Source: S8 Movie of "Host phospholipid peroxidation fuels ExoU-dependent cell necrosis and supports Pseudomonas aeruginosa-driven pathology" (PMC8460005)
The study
The authors study how ExoU, a phospholipase that the bacterium Pseudomonas aeruginosa injects into host cells, affects those cells, and whether lipid peroxidation in the host plays a part. They use macrophages, other cell types, mice and human bronchial organoids grown from normal lung tissue next to tumours removed from patients.

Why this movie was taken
It belongs to a set of organoid movies, uninfected or microinjected with bacteria with or without exoU, each with or without ferrostatin-1, an inhibitor of lipid peroxidation. This one is the uninfected condition with 40 µM ferrostatin-1, given 1 h beforehand in infection experiments and kept throughout. The organoid sits in gel. Propidium iodide (red) is in the medium; it enters cells whose plasma membrane has become permeable. Single panel, transmitted light with the red signal, 10x objective, 37°C, one image every 15 min. The printed clock runs from 0 to 690, which fits minutes (no unit is printed). Scale bar 275 µm.

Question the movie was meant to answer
Do the shape, size and propidium iodide signal of an uninfected organoid kept in ferrostatin-1 change over about 12 h, and if so when and where?

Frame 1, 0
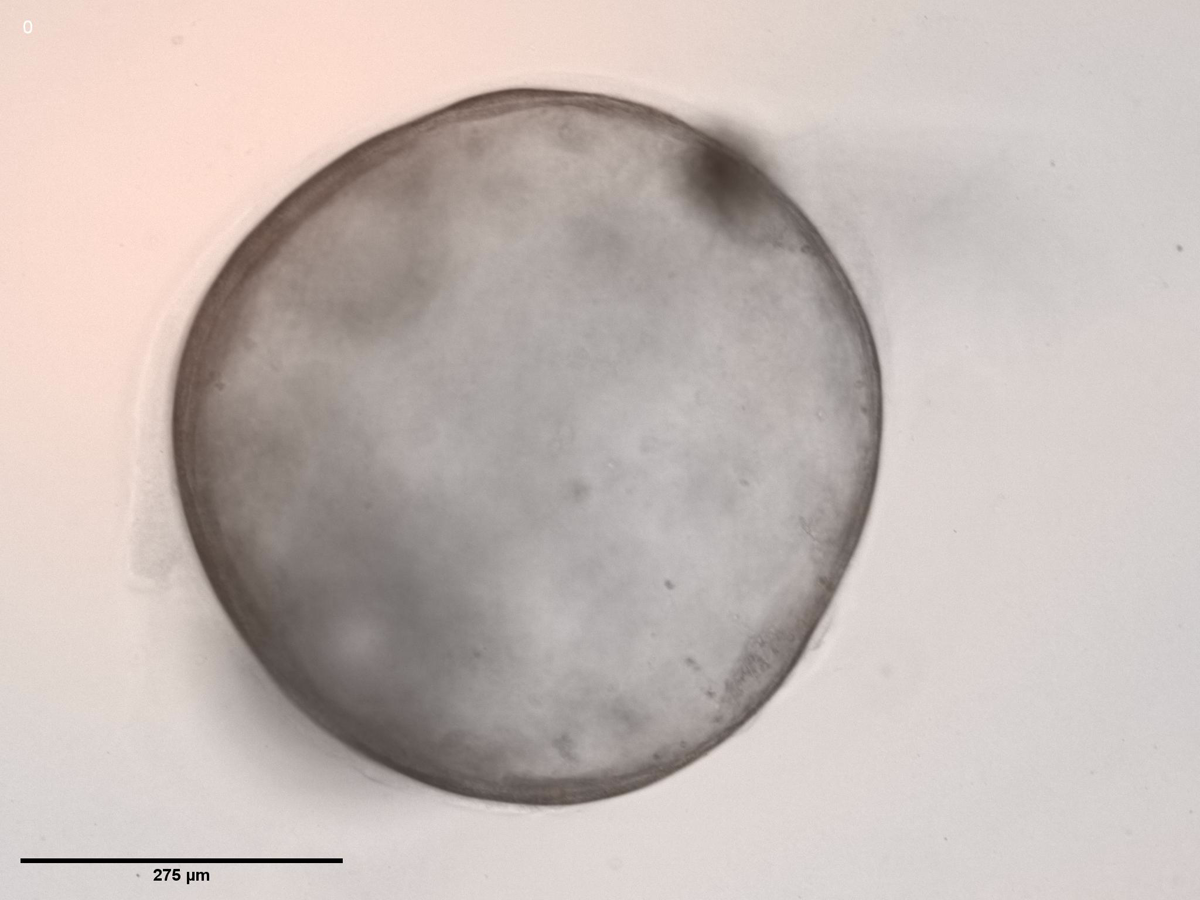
Human bronchial epithelial cells have built a hollow sphere here, a closed sheet about 600 µm across around a fluid-filled lumen. In airway organoids grown in gel, the basal side normally faces the matrix and the apical side faces the lumen. Basal cells renew the sheet, while secretory and ciliated cells handle mucus and fluid. Tight junctions and ion transport let such an epithelium hold fluid under slight pressure, and the taut, rounded outline fits that state. The wall appears as a thin, continuous dark rim where the light crosses the sheet edge-on, with no visible break. Cell types cannot be told apart at this magnification.

Propidium iodide in the medium tests each cell's plasma membrane: it binds nucleic acids and brightens only where the membrane has failed. No cell or patch of the wall shows distinct signal now, and the broad tint to one side extends into cell-free gel, so it is background. The epithelium therefore starts apparently intact. The dense blurred patch at the margin may be a thicker cell cluster or out-of-focus debris, and the small specks over the sphere are probably shed material.

Ferrostatin-1 traps the lipid radicals that propagate peroxidation. Without bacteria or ExoU, this organoid tests whether the drug, culture and imaging by themselves disturb the barrier or kill cells.

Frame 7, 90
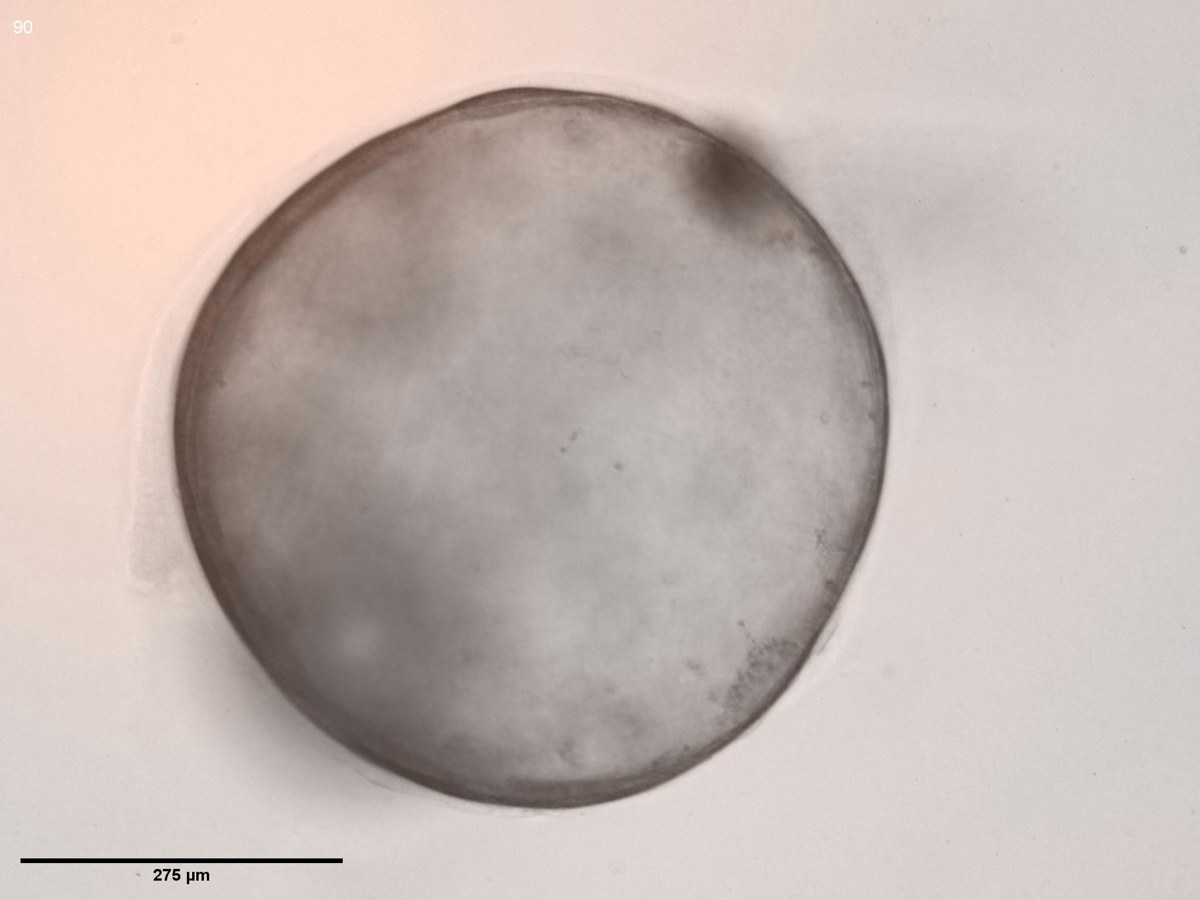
The epithelium is holding its barrier and probably still moving a little fluid into the lumen. The sphere stays round and taut with a continuous wall, and its diameter rises by about 0.7%, a little in every 15 min step. All flanks move outward, one of them most. If equal in all directions, that is roughly 2% more volume. Slow ion-driven secretion, with water following by osmosis, could produce it, but a small focus change could also account for it.

One small clump just inside the wall, beside the dark marginal patch, gains weak propidium iodide signal between about 60 and 90. It is only about a cell or two across, so it probably marks one or a few cells, in the sheet or shed from it, whose membranes have failed. The wall on the tinted side also takes on a faint reddish band, but that comes on in step with a stronger tint in the cell-free gel by 15, so it is not evidence of uptake. The rest of the sheet shows no sign of membrane failure after 90 min in ferrostatin-1.

The granular cluster along the inner margin stays in place while its grains sharpen, and small specks elsewhere fade or appear. This is probably shed cells or mucus shifting or changing focus. It shows no propidium iodide signal.

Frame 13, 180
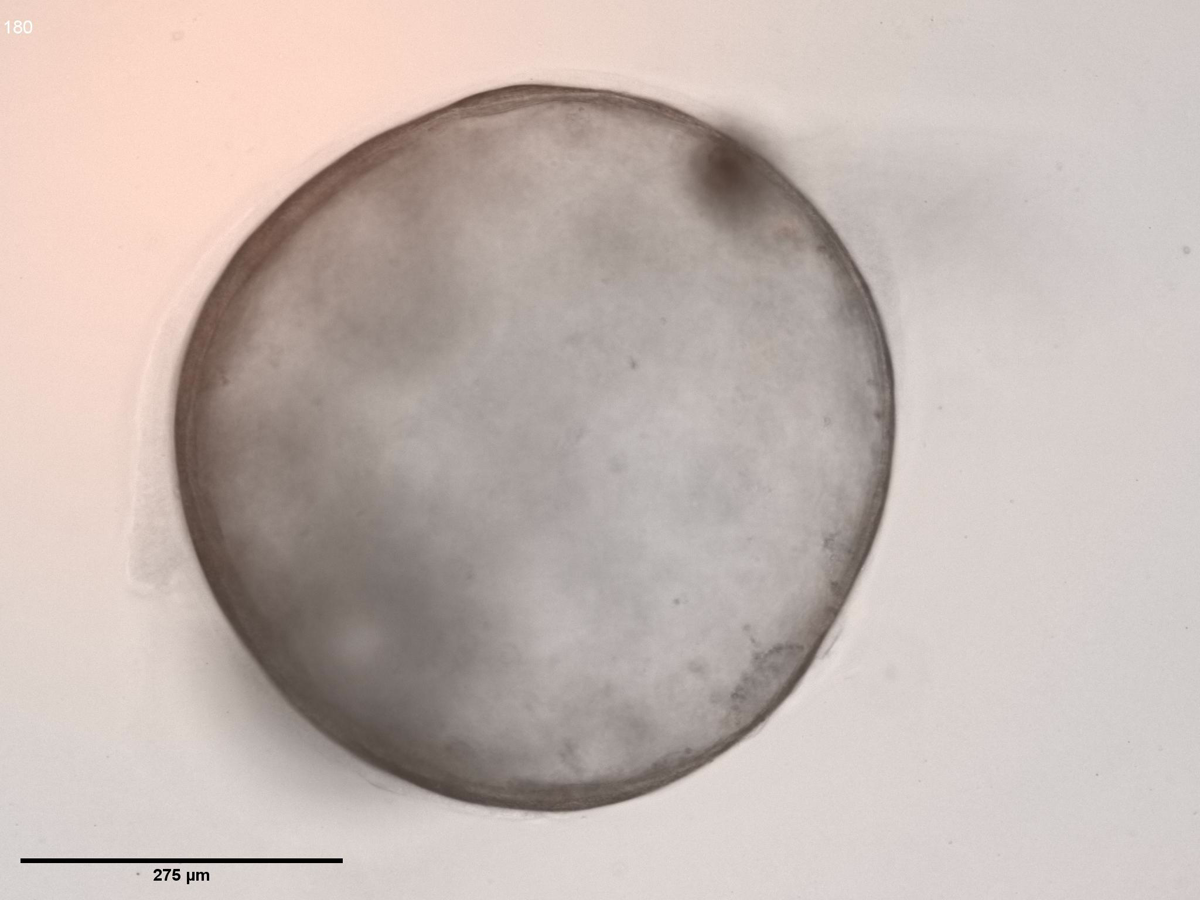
The epithelium is still sealed and still slowly filling. The sphere widens by about 0.9% more, at about the earlier pace and without a jump or collapse. It has now gained about 1.6% in diameter since the start, or roughly 5% in volume if the growth is equal in all directions. Specks in the gel around it are pushed outward as well, so the organoid is really expanding and this is not a focus change. That favours net ion-driven fluid secretion with the sheet stretching to match. Cell growth or spreading could contribute, but the cells cannot be resolved.

Most of the advance is again on one flank, by about 4 µm once drift is allowed for, while the opposite side moves less than 1 µm. The gel may resist unevenly. The granular cluster moves with the wall, so it is probably attached to it, while specks over the centre blur as that surface or the material leaves focus.

The small clump beside the dark marginal patch keeps its weak propidium iodide signal, which has levelled off since about 105. No further cell gains distinct signal, so after three hours membrane failure is at most very local in ferrostatin-1.

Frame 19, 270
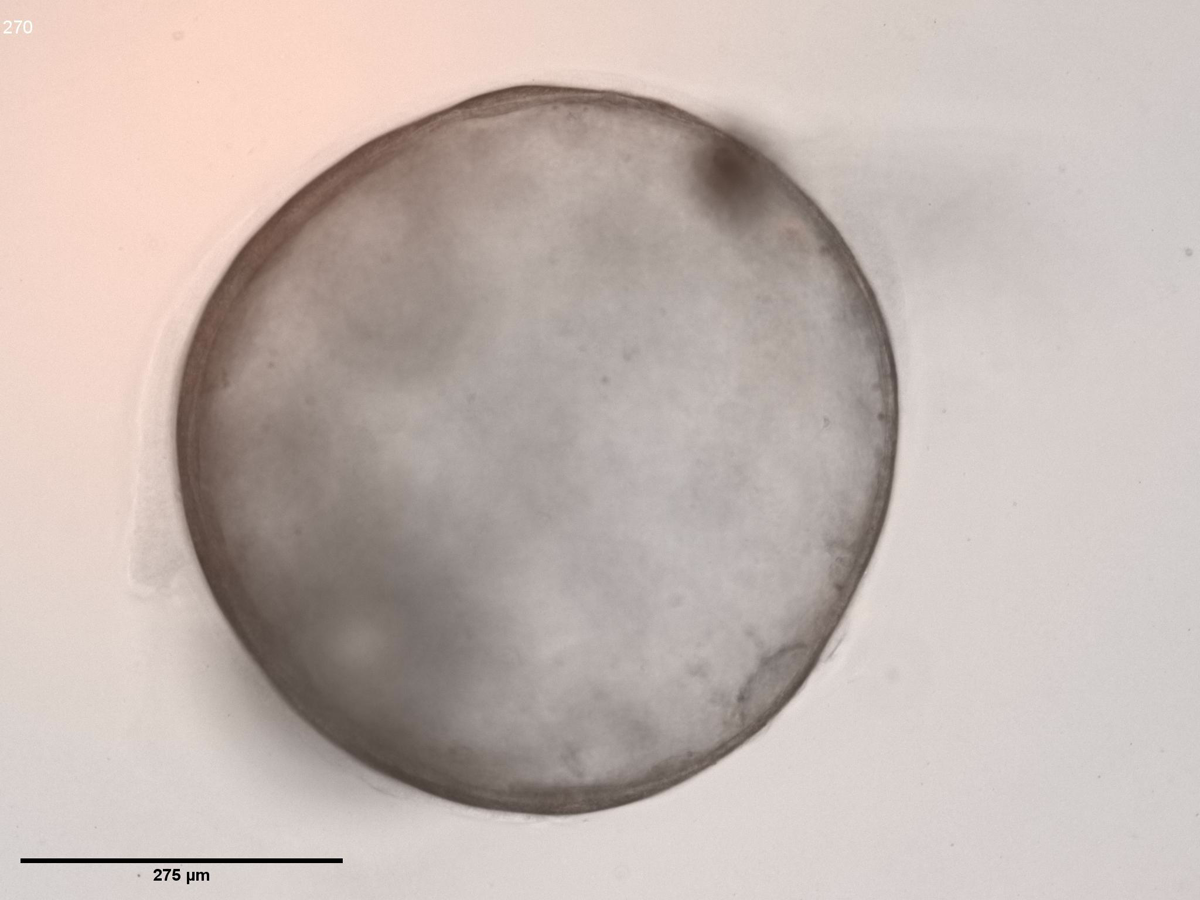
The epithelium keeps its seal, but its swelling has slowed almost to a standstill. The wall stays continuous, smooth and taut, and the diameter rises by only about 0.3-0.4%, nearly all of it before 240. Fluid secretion and absorption are probably now nearly balanced, or tension in the stretched sheet and gel resists further filling. A leak is unlikely, because a leaking organoid would be expected to slacken or shrink.

The whole organoid moves about 2-3 µm, and a speck in the gel moves similarly, so this is mostly drift.

The cluster on the inner wall loses some of its grainy look and shows a clearer curved edge, either from mucus or shed cells settling or from a slight focus change.

The weak propidium iodide signal in the small clump beside the dark marginal patch neither grows nor spreads, and no other cell clearly gains signal. After 4.5 h in ferrostatin-1 there is no sign of spreading membrane failure.

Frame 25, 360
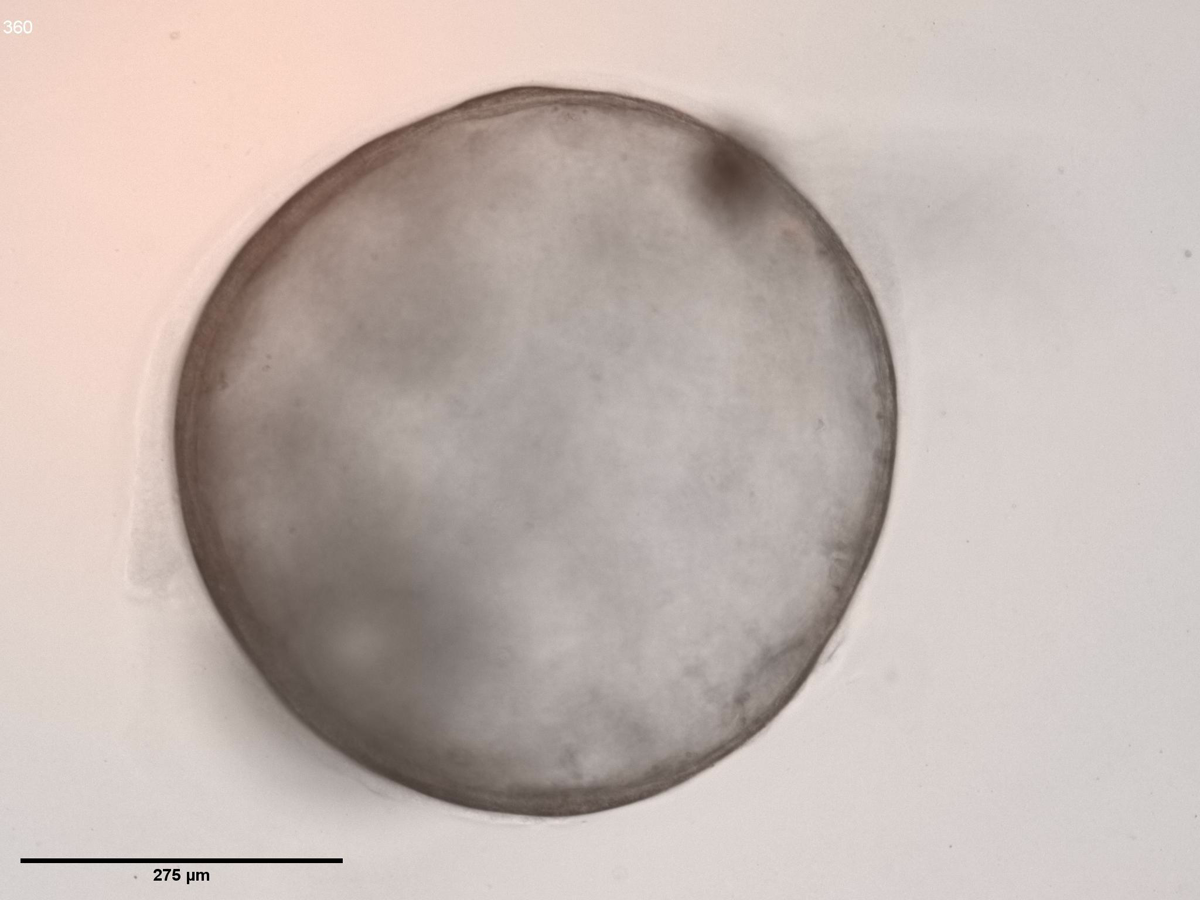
The epithelium fills very slightly further, reaches its largest size at about 330, and then starts to ease back. The diameter creeps up by about 0.2% to roughly 2.2% above the start, then slips by about 0.1% in the two steps to 360. These are small changes, but they run smoothly from frame to frame. The roughly 2 µm shift of the outline is mostly drift, as gel specks move similarly. The wall stays taut and continuous. Secretion and absorption are probably close to balance at this peak, perhaps with the stretched sheet and gel resisting further filling. The frames cannot separate these, but a substantial leak would be expected to let the sphere slacken.

The cluster on the inner wall keeps its curved edge, now softer and broader, while specks near the opposite wall sharpen. Small focus changes or loosely held luminal material could both explain this.

The weak propidium iodide signal in the small clump beside the dark marginal patch persists without spreading, and no other cell gains distinct signal.

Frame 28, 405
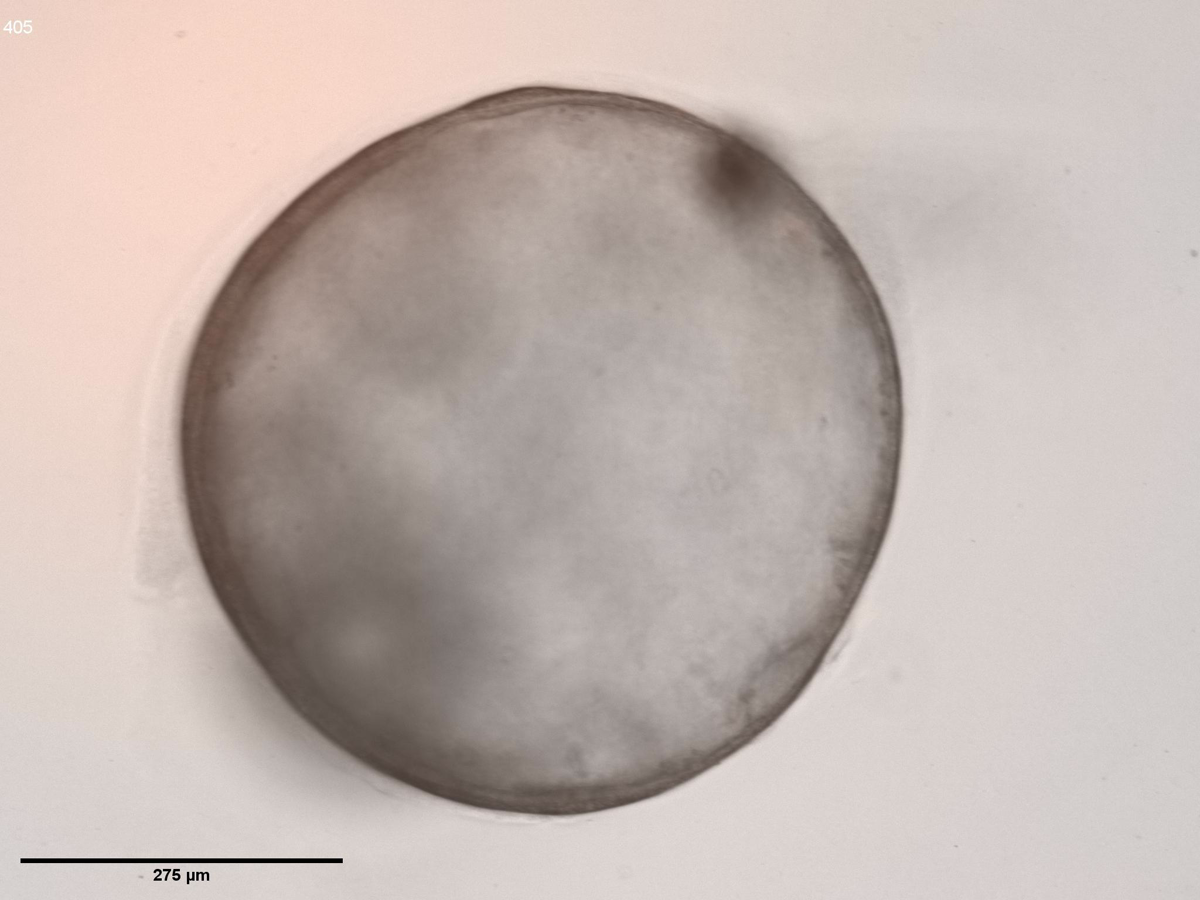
The epithelium has begun to give back a little fluid. The diameter falls by about 0.2% over these 45 min, in small steps in the same direction, and once drift is removed every flank I can follow has moved inward by about 0.3-1.2 µm. One such step would be within error, but the run of them suggests that absorption now slightly exceeds secretion, although relaxation of the sheet and gel could give the same result. The whole organoid also moves about 5 µm, but gel specks move just as far, so that is drift and not crawling. The wall remains continuous and taut, as expected if its junctions are sealed and the lumen is still under slight pressure.

Small specks near the wall travel with it, so they are probably attached to the epithelium or lie close against it. The two lateral walls look softer while the other walls stay sharp, so this is movement during the exposure and not thinning or loosening of the sheet.

The weak propidium iodide signal in the small clump beside the dark marginal patch does not grow, and no other cell gains distinct signal, so there is no spreading membrane failure.

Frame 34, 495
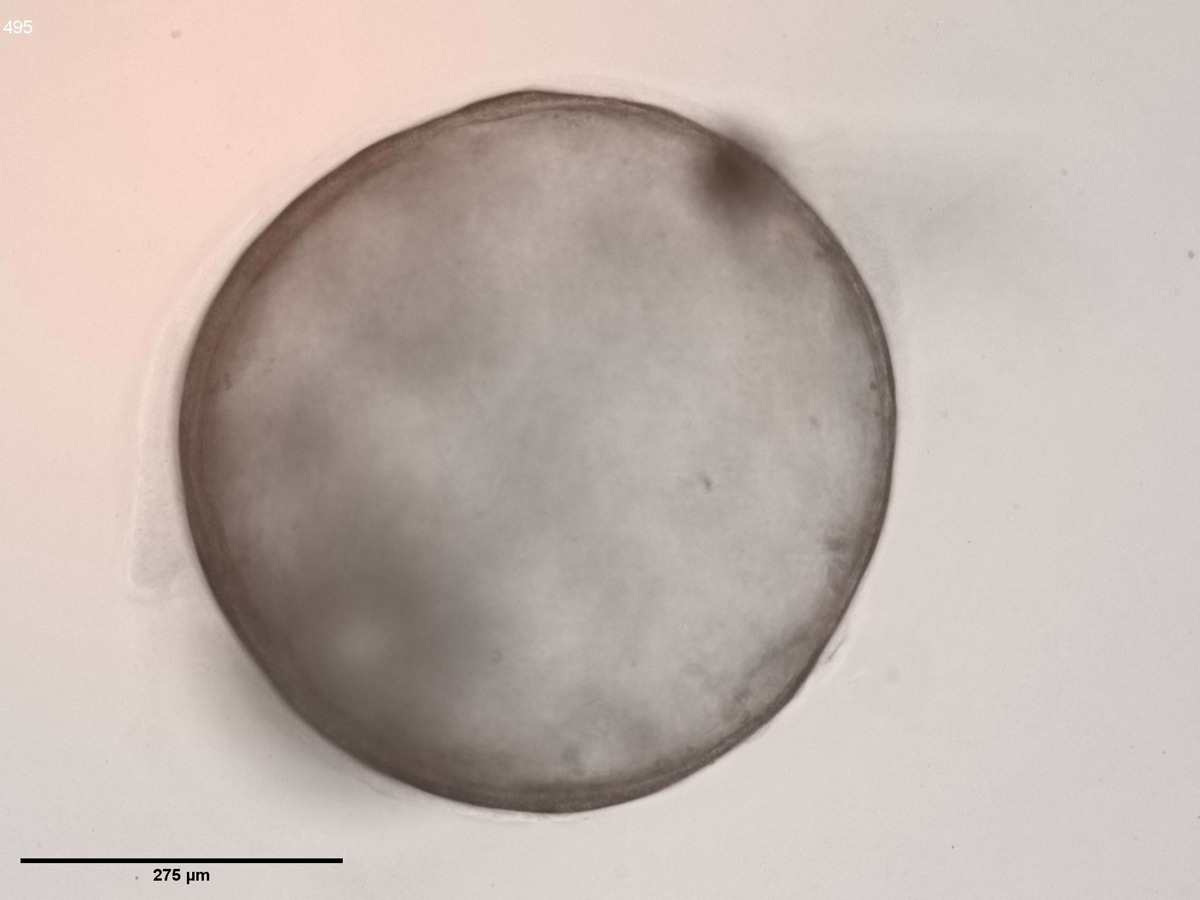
The epithelium is giving back some of the fluid it gained. The sphere narrows by about 0.6% over these 90 minutes, without any sudden step and on all flanks once drift is removed. If equal in all directions, this is roughly 2% less volume, perhaps because absorption now exceeds secretion or because tension in the sheet eases. The wall beside the dark marginal patch has had a shallow crest with a flattened stretch next to it since the start, and both become slightly sharper, as expected if the sheet is a little less stretched.

A speck over the sphere sharpens gradually from a pale ring to a compact dot, so focus or luminal material is shifting a little, and this could trim the apparent outline slightly.

The wall remains continuous with no visible tear. The weak propidium iodide signal in the small clump beside the dark marginal patch does not strengthen, and no other cell clearly gains signal. The loss of volume therefore comes without spreading membrane failure, although this dye would not reveal a small leak between living cells.

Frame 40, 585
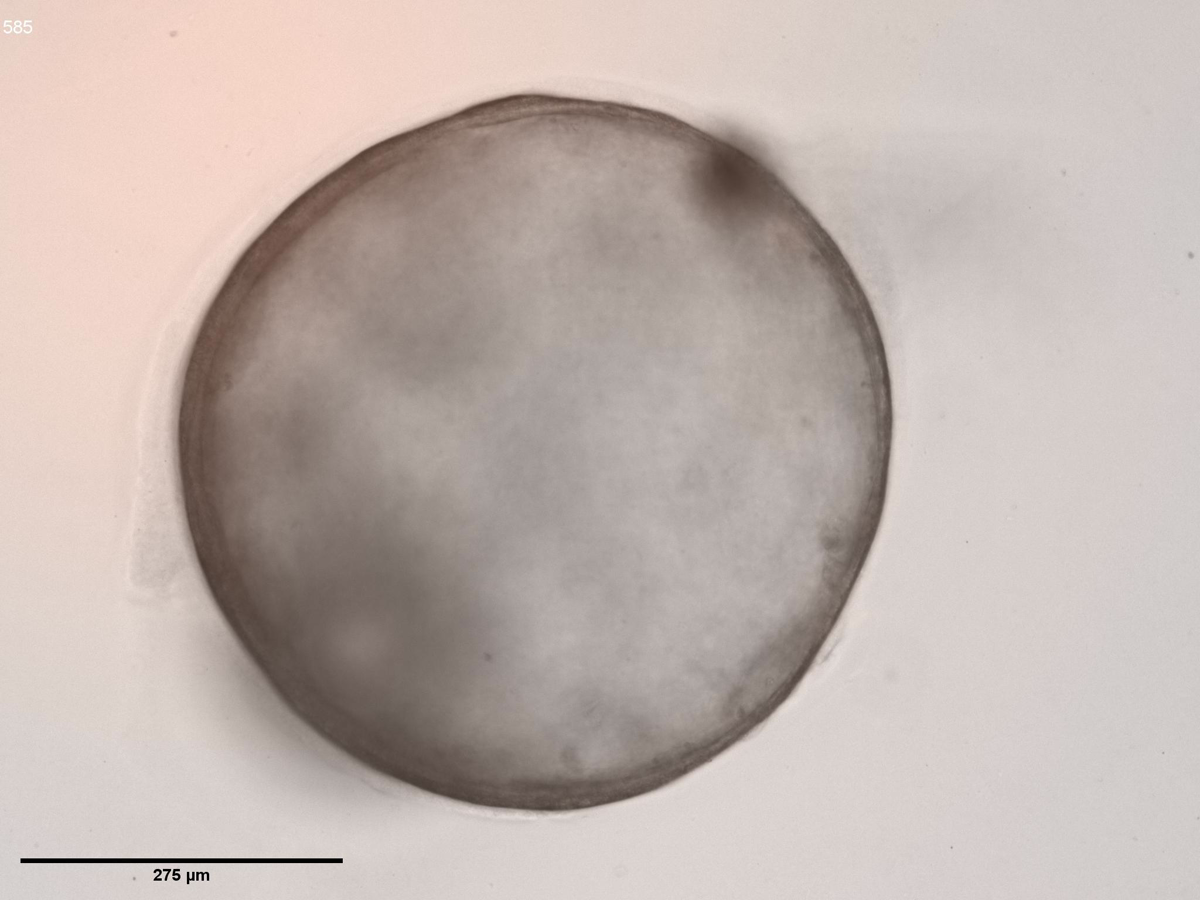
The epithelium is continuing to give back fluid. The sphere narrows by another 0.7%, gradually, with every flank moving inward by about 1-3 µm once drift is removed. The central speck that had sharpened by 495 blurs again, yet the outline keeps shrinking, which supports a real contraction over a focus artefact. If equal in all directions, it is roughly 2% less volume, so most of the early gain has now gone.

The crest beside the dark marginal patch becomes slightly more angular and the stretch next to it slightly flatter, as expected if lumen pressure and sheet tension are easing. Absorption probably now exceeds secretion. A slow leak between cells or active contraction of the sheet remains possible.

The wall stays continuous. The faint reddish band on the flank facing the tinted gel has been there since 15 and is fading slowly as the tint fades, without cell-sized bright spots, so it is not clear evidence of propidium iodide uptake. The small clump beside the dark marginal patch stays weakly marked and does not spread. The shrinkage therefore occurs without wider membrane failure.

